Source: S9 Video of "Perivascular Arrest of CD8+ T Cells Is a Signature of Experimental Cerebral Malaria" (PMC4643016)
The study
The authors use two-photon microscopy through the thinned skull of living, anaesthetised mice to film T cells in the brain during infection with Plasmodium berghei ANKA, which causes experimental cerebral malaria, or P. berghei NK65, which does not.

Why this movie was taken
It is the NK65 example, day 7 after infection, for comparison with an ANKA movie. The mouse is an hCD2-DsRed x CX3CR1-GFP dual reporter. Red: DsRed T cells. Green: CX3CR1+/GFP cells (subsets of monocytes, macrophages and dendritic cells, and all microglia). Cyan: blood vessels, filled with injected Qtracker quantum dots. Maximum intensity projection of a meningeal volume (stated imaging volume 283 x 283 x 30 µm, 2 µm Z step). Two panels show the same field; the left looks noise-filtered and the right less processed, but the caption does not say so. The printed clock runs from 0 to 18 min 20 s (caption: 17 min), probably about 10 s per frame. Scale bar 50 µm.

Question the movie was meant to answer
How do the T cells move around the vessels, and do they contact the CX3CR1+/GFP cells, and for how long?

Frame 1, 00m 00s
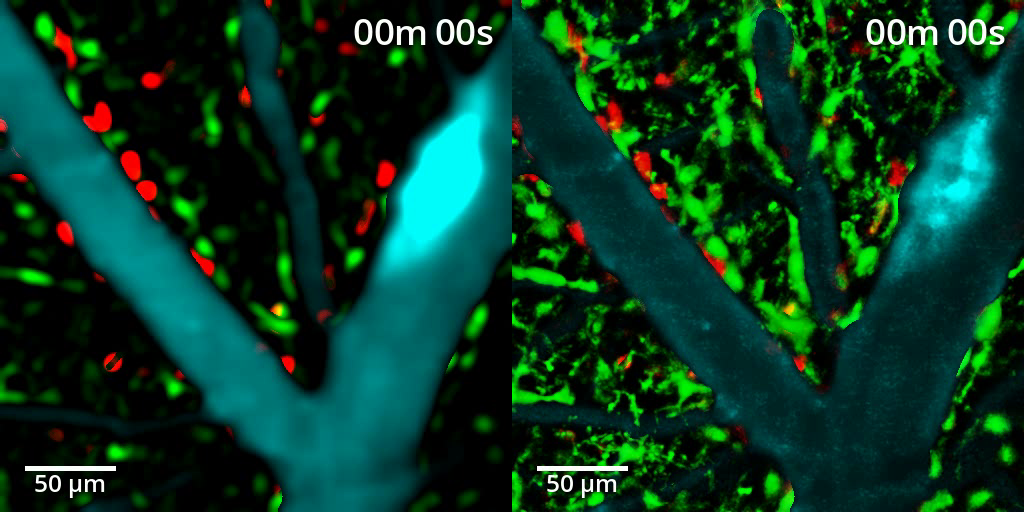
The brain's surface vessels and their surrounding space are a site where blood-borne T cells can adhere, leave the circulation and search for antigen on myeloid cells. In other inflamed tissues, a T cell that finds cognate antigen typically slows or stops beside the presenting cell, while one that does not keeps crawling. The movie tests which behaviour predominates in NK65 infection, where T cells can reach the brain without cerebral malaria.

By day 7, T cells have already gathered here. DsRed T cells line both sides of the large left branch, fewer border the other branches, and some lie away from any large vessel. Their position just outside the Qtracker-filled lumen suggests a perivascular location, but cells clinging to the inner wall could look similar. Some are rounded and others elongated or lobed, a mixture compatible with crawling, though one frame cannot show speed.

CX3CR1-GFP cells are dense throughout. The less processed panel reveals branched cells, probably microglia, and stout bodies along vessels that may be perivascular or meningeal macrophages or monocytes. Several T cells adjoin GFP cells, and the signals overlap near the vessel fork; because the projection collapses depth, these are only candidate contacts. One stretched body between the narrow vessel and the large right branch carries DsRed and GFP along its whole length, so it may be a single cell with both markers. The large vessels remain broadly filled with tracer, without an obvious leak.

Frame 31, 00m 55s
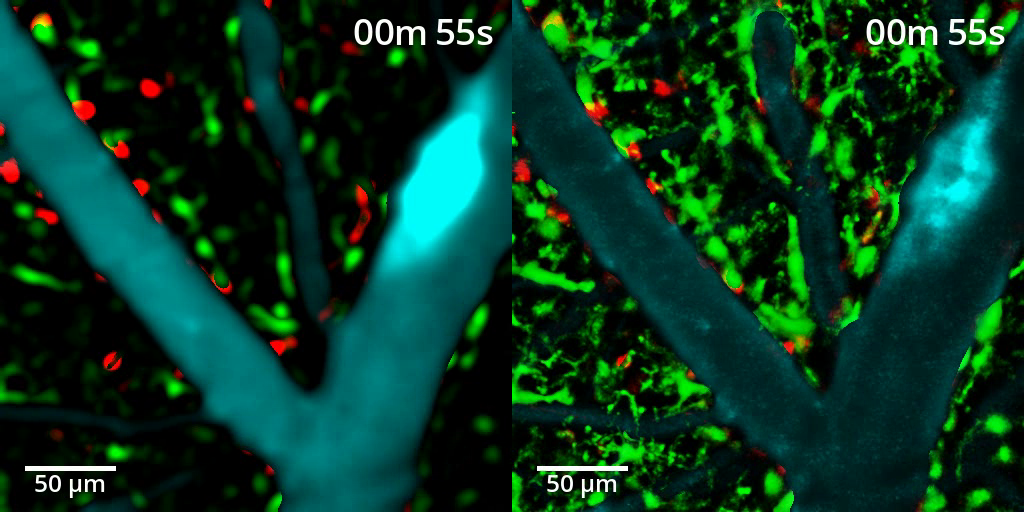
The T cells are crawling actively, and along the large left branch they travel in both directions. Several on its borders advance away from the fork, while one crawls toward it, covering roughly 15 µm in 55 s. Opposite movements beside the same vessel, with shapes changing between rounded, lobed and stretched, argue against passive transport by blood flow, although crawling on the inner wall remains possible. One T cell away from the large vessels hardly moves, so motility varies.

The moving cells meet CX3CR1-GFP cells that largely hold their positions. The T cell heading toward the fork flattens into a crescent around a GFP cell, and others newly overlap GFP cells farther up the vessel. They may be probing for antigen or simply squeezing past. The earlier overlap near the fork is gone by 14 s, suggesting a brief encounter or cells passing at different depths. No newly formed overlap has yet lasted long enough to indicate arrest.

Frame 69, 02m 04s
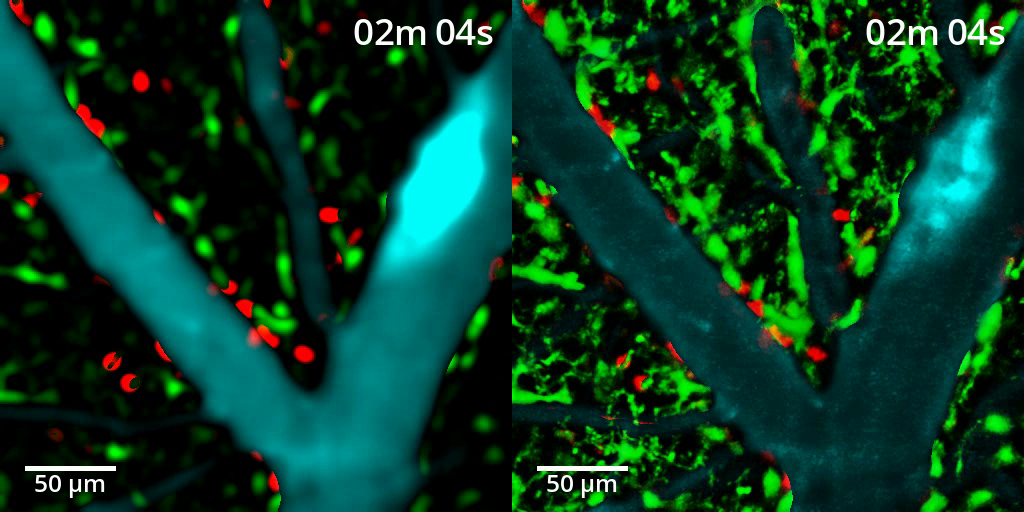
The T cells keep crawling and use the large left branch as a shared track, with contacts that look mostly brief. The T cell that wrapped a GFP cell slides off by about 01m 23s and reaches the next GFP cluster toward the fork, roughly 17 µm along in 69 s. By 01m 50s another curves around the GFP cell it left. This reuse suggests that the perivascular space or vessel wall guides them; bending around a GFP cell could be squeezing past as easily as antigen probing.

Farther up the same border, a T cell leaves a GFP cell and travels away from the fork to join another T cell. Between the narrow vessel and the large right branch, one rounds up as it crosses toward the narrow vessel. The stretched body carrying both markers slides about 10 µm toward a GFP cell nearer the fork with its two signals still together, which favours one cell over two stacked ones.

Behaviour still varies. Near the fork, two T cells that had overlapped separate, and one lingers beside the GFP cluster. The slow T cell away from the large vessels stays put and gains a neighbour, probably from another depth. These slower cells are the candidates for longer contact.

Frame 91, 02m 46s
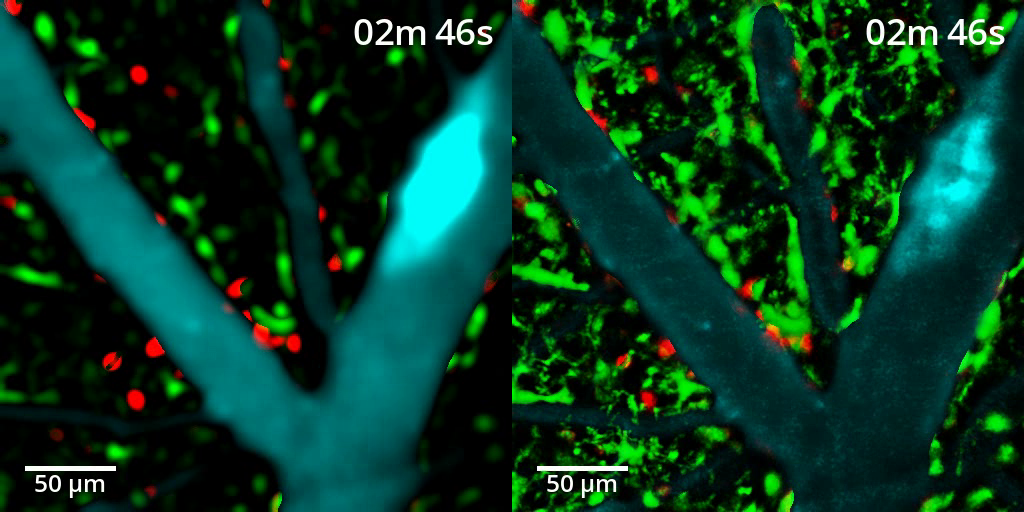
The T cells keep moving, but some now dwell beside CX3CR1-GFP cells while others pass. The T cell in the crook of the fork turns back after 02m 18s and joins the T cells beside the GFP cluster, about 10 µm away. One of these has held that overlap throughout, making it the best candidate so far for a longer contact, although crowding in the narrow space could also hold it.

Between the branches, one T cell stays against a GFP cell while the elongated one above it fades, probably leaving the imaged depth. Another reaches the narrow vessel and shrinks to a sliver on its border, either flattening there or slipping above or below it.

On the outer border of the large left branch, a T cell does the reverse: a sliver at the vessel edge fills out toward a whole cell by 02m 46s. It could be leaving the vessel or coming out from beneath it. Nearby, the slow T cell stays put, but its neighbour moves about 10 µm in 42 s. That neighbour's notch fills in as it leaves a faint GFP signal, so the earlier crescents may partly reflect masking by GFP cells rather than true wrapping.

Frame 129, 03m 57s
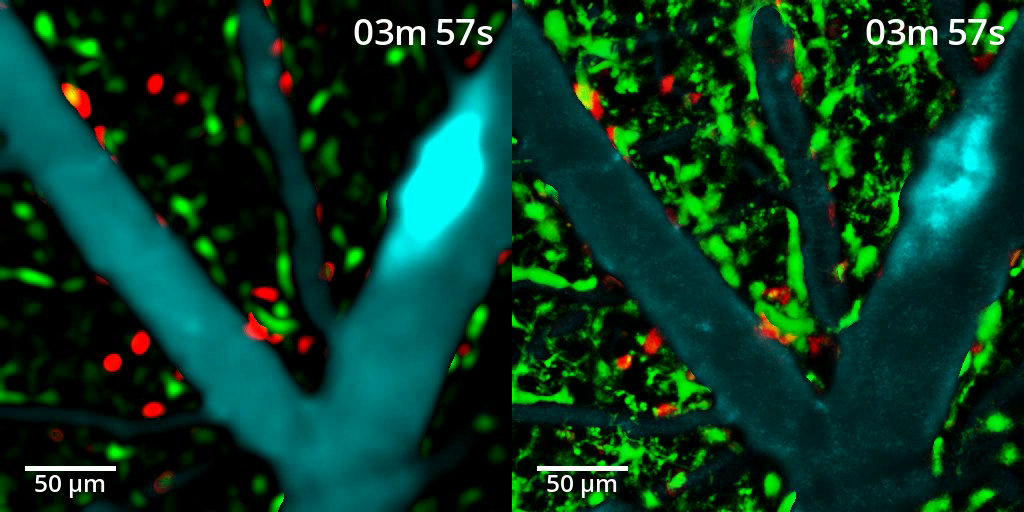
The T cells show both behaviours in this interval: some pass CX3CR1-GFP cells while others pause beside them. Beside the large left branch near the fork, a T cell partly encloses a fixed, faint GFP body at 03m 00s, slides round it and releases it by about 03m 57s, ending roughly 15 µm along. The contact yields quickly, as expected of scanning or squeezing past, and some of the apparent enclosure may be masking.

Farther up that border, a stretched T cell comes to overlap a GFP cell by 03m 00s and still does 57 s later, while a second T cell separates from it. That overlap could be a longer contact or depth overlap.

At the fork, a T cell crawls in along the vessel border, so crowding makes the earlier long-contact candidate hard to follow. Beside the narrow vessel, the T cell against a GFP cell fades, probably leaving the imaged depth, while two others advance about 10 µm away from the fork. Left of the large branch, the T cell that came out at the vessel border crawls about 8 µm farther into the tissue, whereas the slow one hardly moves.

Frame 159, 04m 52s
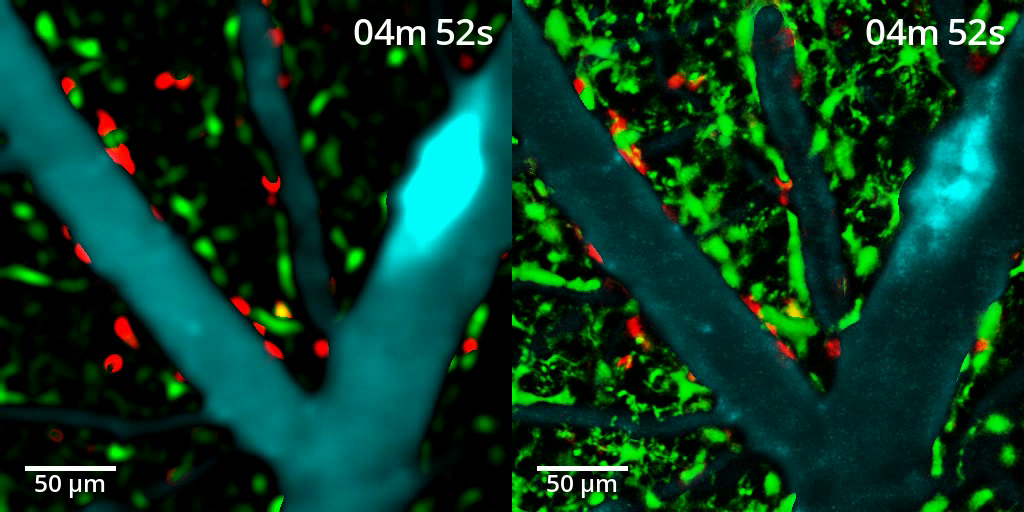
The T cells break off some contacts and begin others, so even overlaps lasting over a minute are not firm arrests. High on the large left branch, the overlap seen since 03m 00s opens between 04m 11s and 04m 25s. One T cell pulls away toward the fork and reaches the next GFP cell by 04m 52s, about 20 µm along, while a smaller DsRed body stays at the first, probably a second T cell that had been hidden. Another T cell slips past that next GFP cell in the same direction. Such serial visits fit scanning, or simply a shared path.

Near the fork, the crowd loosens: DsRed signal curves around the end of the GFP cluster, then splits into T cells spread along the vessel border. The T cell above the cluster comes to overlap a small GFP body by 04m 25s and is still there 27 s later, making it a new dwell candidate.

Beside the narrow vessel, a T cell appears, probably from another depth, and becomes crescent-shaped. Left of the large branch, one T cell still barely moves.

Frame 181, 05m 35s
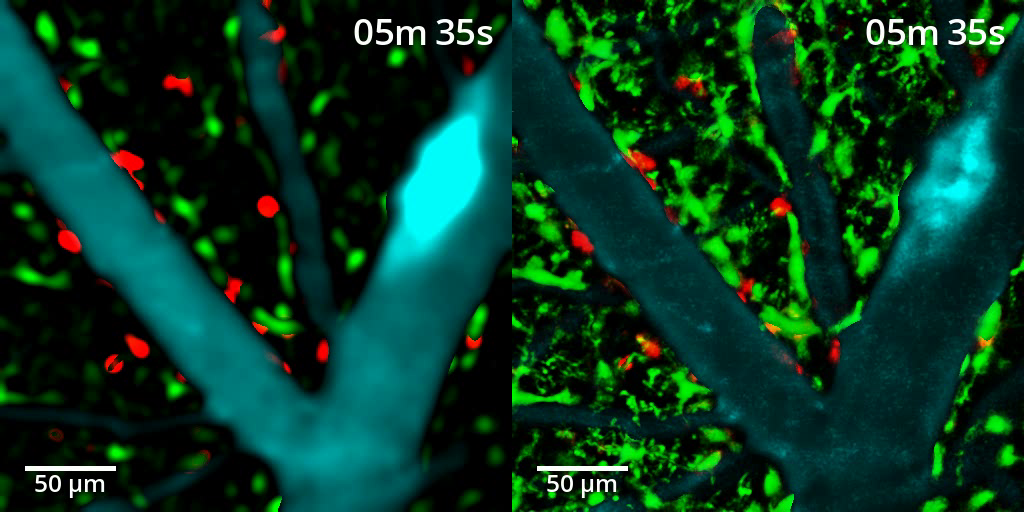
The T cells are squeezing past CX3CR1-GFP cells rather than settling on them, and the newest dwell candidate is lost. The T cell overlapping the small GFP body above the fork cluster shrinks from 05m 06s and is gone by 05m 35s, after roughly a minute. Only a sliver remains below the cluster, so it may have slipped underneath or left the imaged depth.

High on the large left branch, a T cell thins as it passes a GFP cell and by 05m 21s merges with the T cell beyond. By 05m 35s this joint DsRed signal has a thin extension along the vessel toward the fork.

Beside the narrow vessel, the crescent becomes an hourglass, then a round body about 12 µm nearer the fork, now abutting the next GFP cell. One T cell threading a tight gap fits best, though a masking GFP process or two cells could look similar.

Other T cells advance about 10 µm away from the fork, while the slow one left of the branch still stays put.

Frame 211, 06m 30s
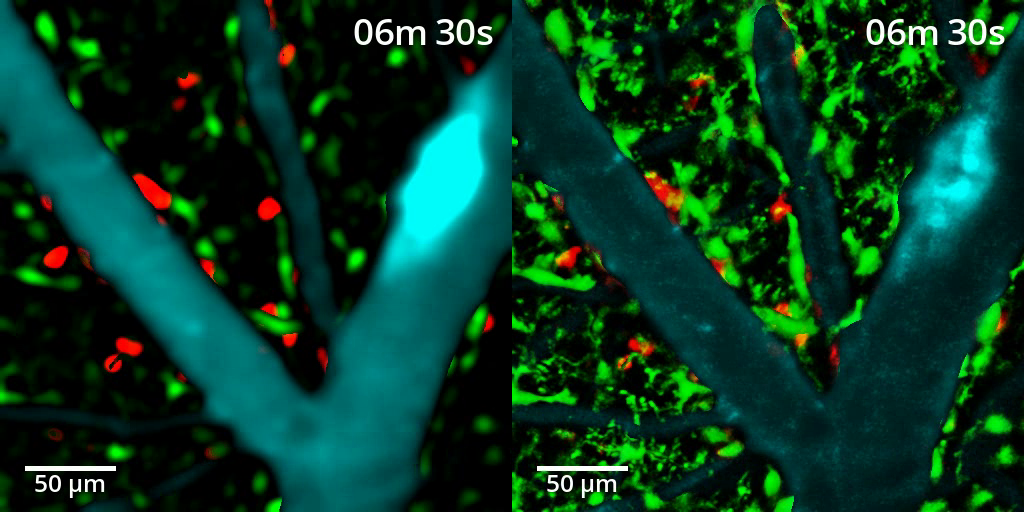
The T cells push forward along the vessel border and slip past some CX3CR1-GFP cells, while one lingers. High on the large left branch, the thin extension seen at 05m 35s was evidently a leading protrusion: the DsRed body fills it by 05m 48s, stretches into a rod and advances about 20 µm toward the fork, reaching the next GFP cell. Lower on this border, another T cell goes the opposite way, bending around a faint GFP body and moving about 18 µm in 55 s.

Beside the narrow vessel, the T cell abutting a GFP cell elongates away at 06m 02s, then rounds up in nearly the same place. That contact has lasted about 55 s, perhaps as probing.

DsRed signal re-emerges on both sides of the fork's GFP cluster, so the dwell candidate I called lost may only have been hidden; its identity is uncertain. Left of the large branch, a T cell moves about 11 µm away from the vessel, while the slow one holds its place.

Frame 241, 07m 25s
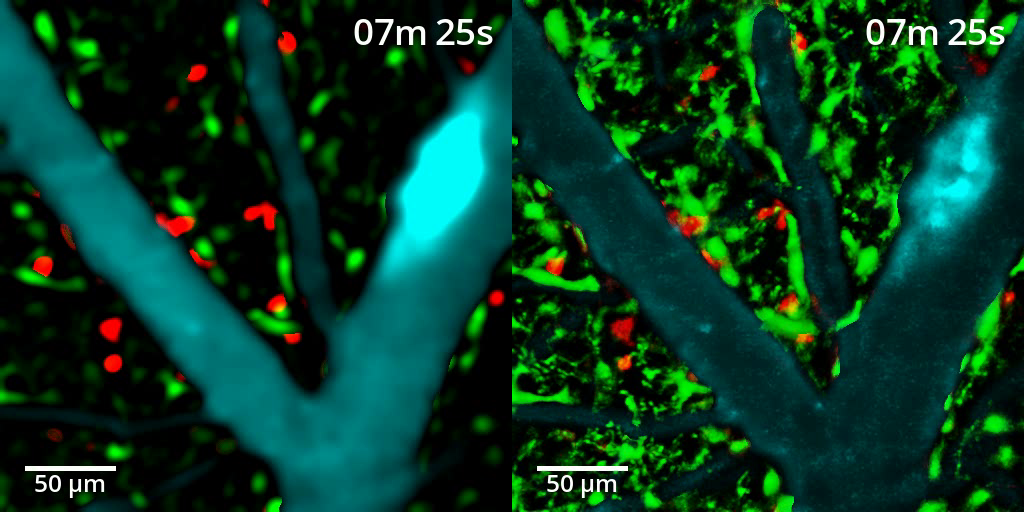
The T cells keep changing shape to negotiate tight spaces, and the advance high on the large left branch now looks like classic amoeboid crawling. The rod-shaped T cell there tapers to a narrow rear by 06m 57s, keeps a broad front toward the fork, then draws the tail in by 07m 25s. It ends compact against a CX3CR1-GFP cell, about 20 µm along. The next T cell stays beside its GFP cell but moves from between two GFP bodies into a crescent along one of them, probably squeezing round it.

Beside the narrow vessel, a T cell has now touched a GFP cell for nearly 2 min, among the longer contacts so far. It forms two arms, one along the GFP cell and one away from the vessel, so it remains motile rather than arrested.

At the fork, one T cell comes to overlap the small GFP body above the GFP cluster by 07m 11s, and another keeps its place along the cluster's underside, so two dwell here at once. Left of the large branch, a T cell merges in outline with the slow one, then separates across a thinning neck. The T cell in the crook of the fork disappears, perhaps into another depth.

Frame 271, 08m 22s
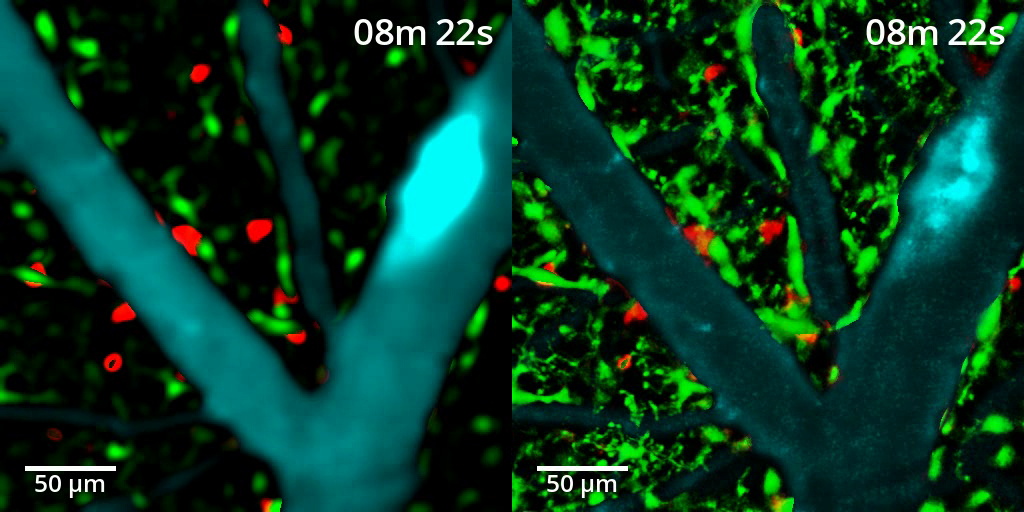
The T cells again let go of some CX3CR1-GFP cells, including one held for nearly 3 min. Beside the narrow vessel, the two-armed T cell draws in its outward arm by 07m 40s, lies along the GFP cell at 07m 53s, then rounds up. By 08m 22s it has pulled back a few micrometres, though the less processed panel leaves a touch possible. Prolonged probing followed by release would fit, but this cannot show whether antigen was recognised.

The fork's two dwellers behave differently. The one on the small GFP body stretches off it by 08m 22s and now touches the elongated GFP cell next to it. The one under the GFP cluster nearly parts from it around 08m 08s but stays, almost 3 min after it appeared there.

High on the large left branch, DsRed signal bridges two T cells by 07m 40s, then gathers into one broad body beside the GFP cell. They probably crowd together or overlap in depth. Left of this branch, the T cell near the slow one stretches and crawls about 11 µm to the vessel border, confirming they are separate cells; the slow one stays put.

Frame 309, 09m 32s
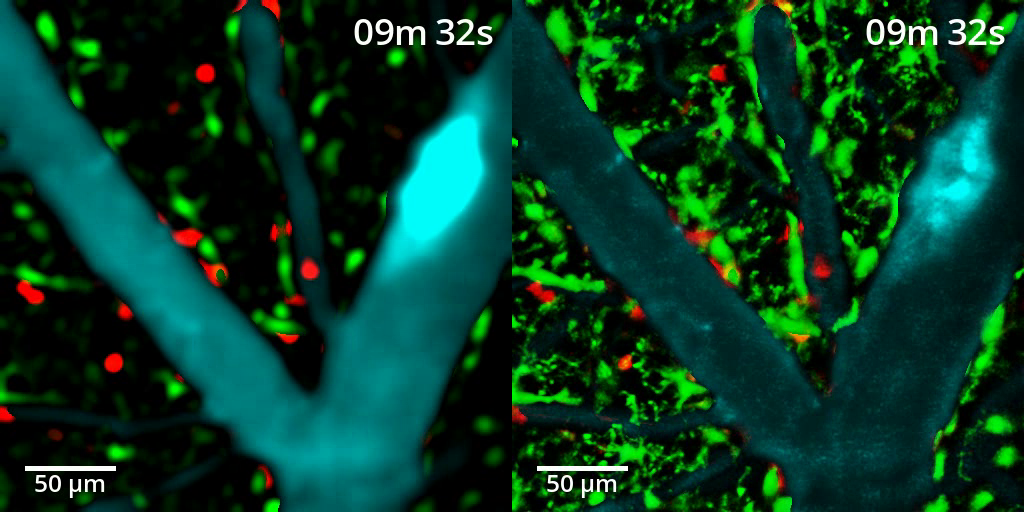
The T cells keep threading between CX3CR1-GFP cells, and the release beside the narrow vessel proves temporary. That T cell touches the GFP cell again by 09m 04s and shows on both sides of it by 09m 32s, probably having passed over or under toward the vessel. So my note of a release after 3 min described a pause between touches.

High on the large left branch, the broad DsRed body bends into a crescent around a GFP cell by 08m 50s, then divides: one T cell reaches the next GFP cell, about 20 µm toward the fork, while DsRed signal persists at the first. This supports crowding of two T cells earlier.

A new T cell overlies the narrow vessel at 09m 18s and moves only about 5 µm in 14 s. At 09m 04s alone, a DsRed streak lay along this vessel's wall about 75 µm farther from the fork. If both are one cell, it was carried down the lumen and then caught, but two cells, or one lying above or below the vessel, remain possible.

Left of the large branch, a T cell leaves the elongated GFP cell it spanned; the slow one stays put.

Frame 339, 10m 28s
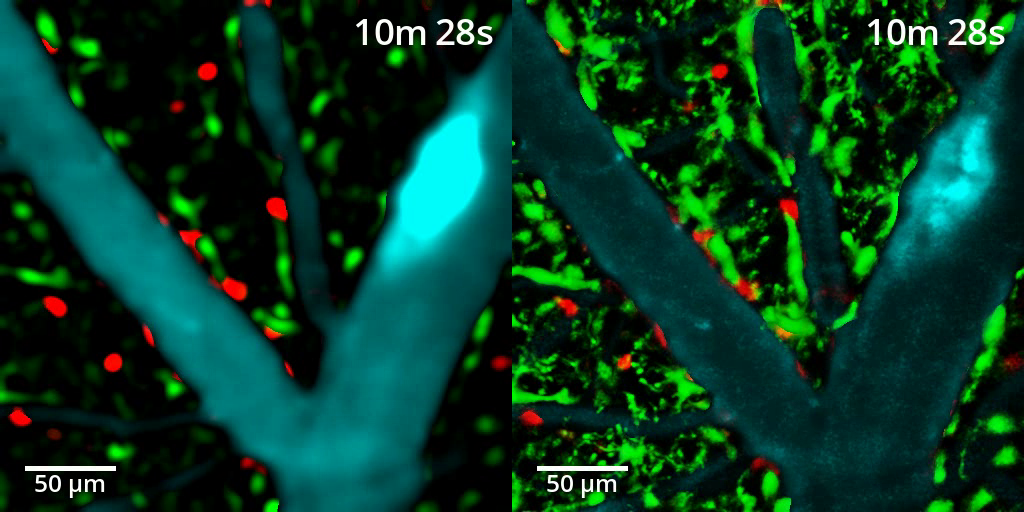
The T cells keep travelling along CX3CR1-GFP cells even during long associations. Beside the narrow vessel, the T cell that showed on both sides of a GFP cell gathers into one body by 10m 13s and ends at the GFP cell's far tip, about 12 µm farther from the fork. Apart from the brief gap, this association spans nearly 5 min, yet the T cell slides along its partner rather than arresting. The T cell under the fork's GFP cluster does the same: it slips about 10 µm along the underside without leaving it, also nearly 5 min after it appeared there.

The T cell overlying the narrow vessel drifts about 10 µm toward the fork by 10m 00s, then only a dim trace remains at 10m 13s. Crawling on the inner wall and then detaching would fit, as would moving out of the imaged depth.

High on the large left branch, one T cell slips off a faint GFP body and advances about 13 µm toward the fork, while its neighbour stays against the adjoining GFP cell. Between the branches, one T cell has drifted only a few micrometres over the past 3 min. Left of the large branch, the slow one still stays put.

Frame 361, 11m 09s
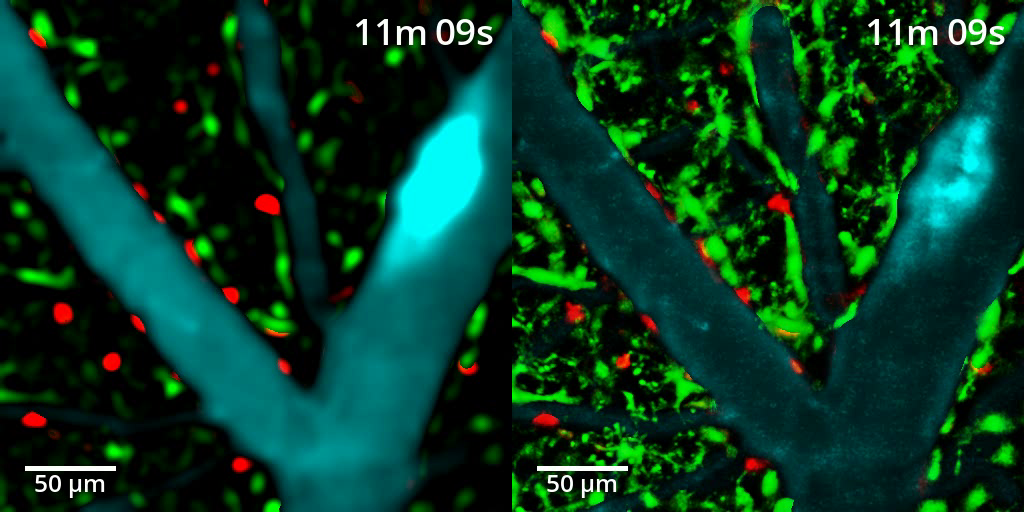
The T cells keep arriving at CX3CR1-GFP cells and moulding against them, and some come from outside the vessel border. On the far side of the large right branch, a T cell crawls about 18 µm toward the vessel in 41 s, mostly after 10m 42s. It touches the end of a bordering GFP cell at 10m 56s and curves under it by 11m 09s. That speed, near 26 µm per min, fits active crawling.

High on the large left branch, a T cell changes from a wedge to a crescent against a GFP cell it barely leaves, while two slim T cells line the border behind it. On the opposite border, another advances about 9 µm away from the fork.

Beside the narrow vessel, the long-associated T cell shifts about 6 µm from the GFP cell's tip; a touch remains possible, so release is uncertain. At the fork, the T cell under the GFP cluster keeps its contact, now over 5 min. Where the narrow vessel meets the fork, a DsRed streak brightens, perhaps a T cell rising from deeper. The slow T cell left of the large branch still stays put.

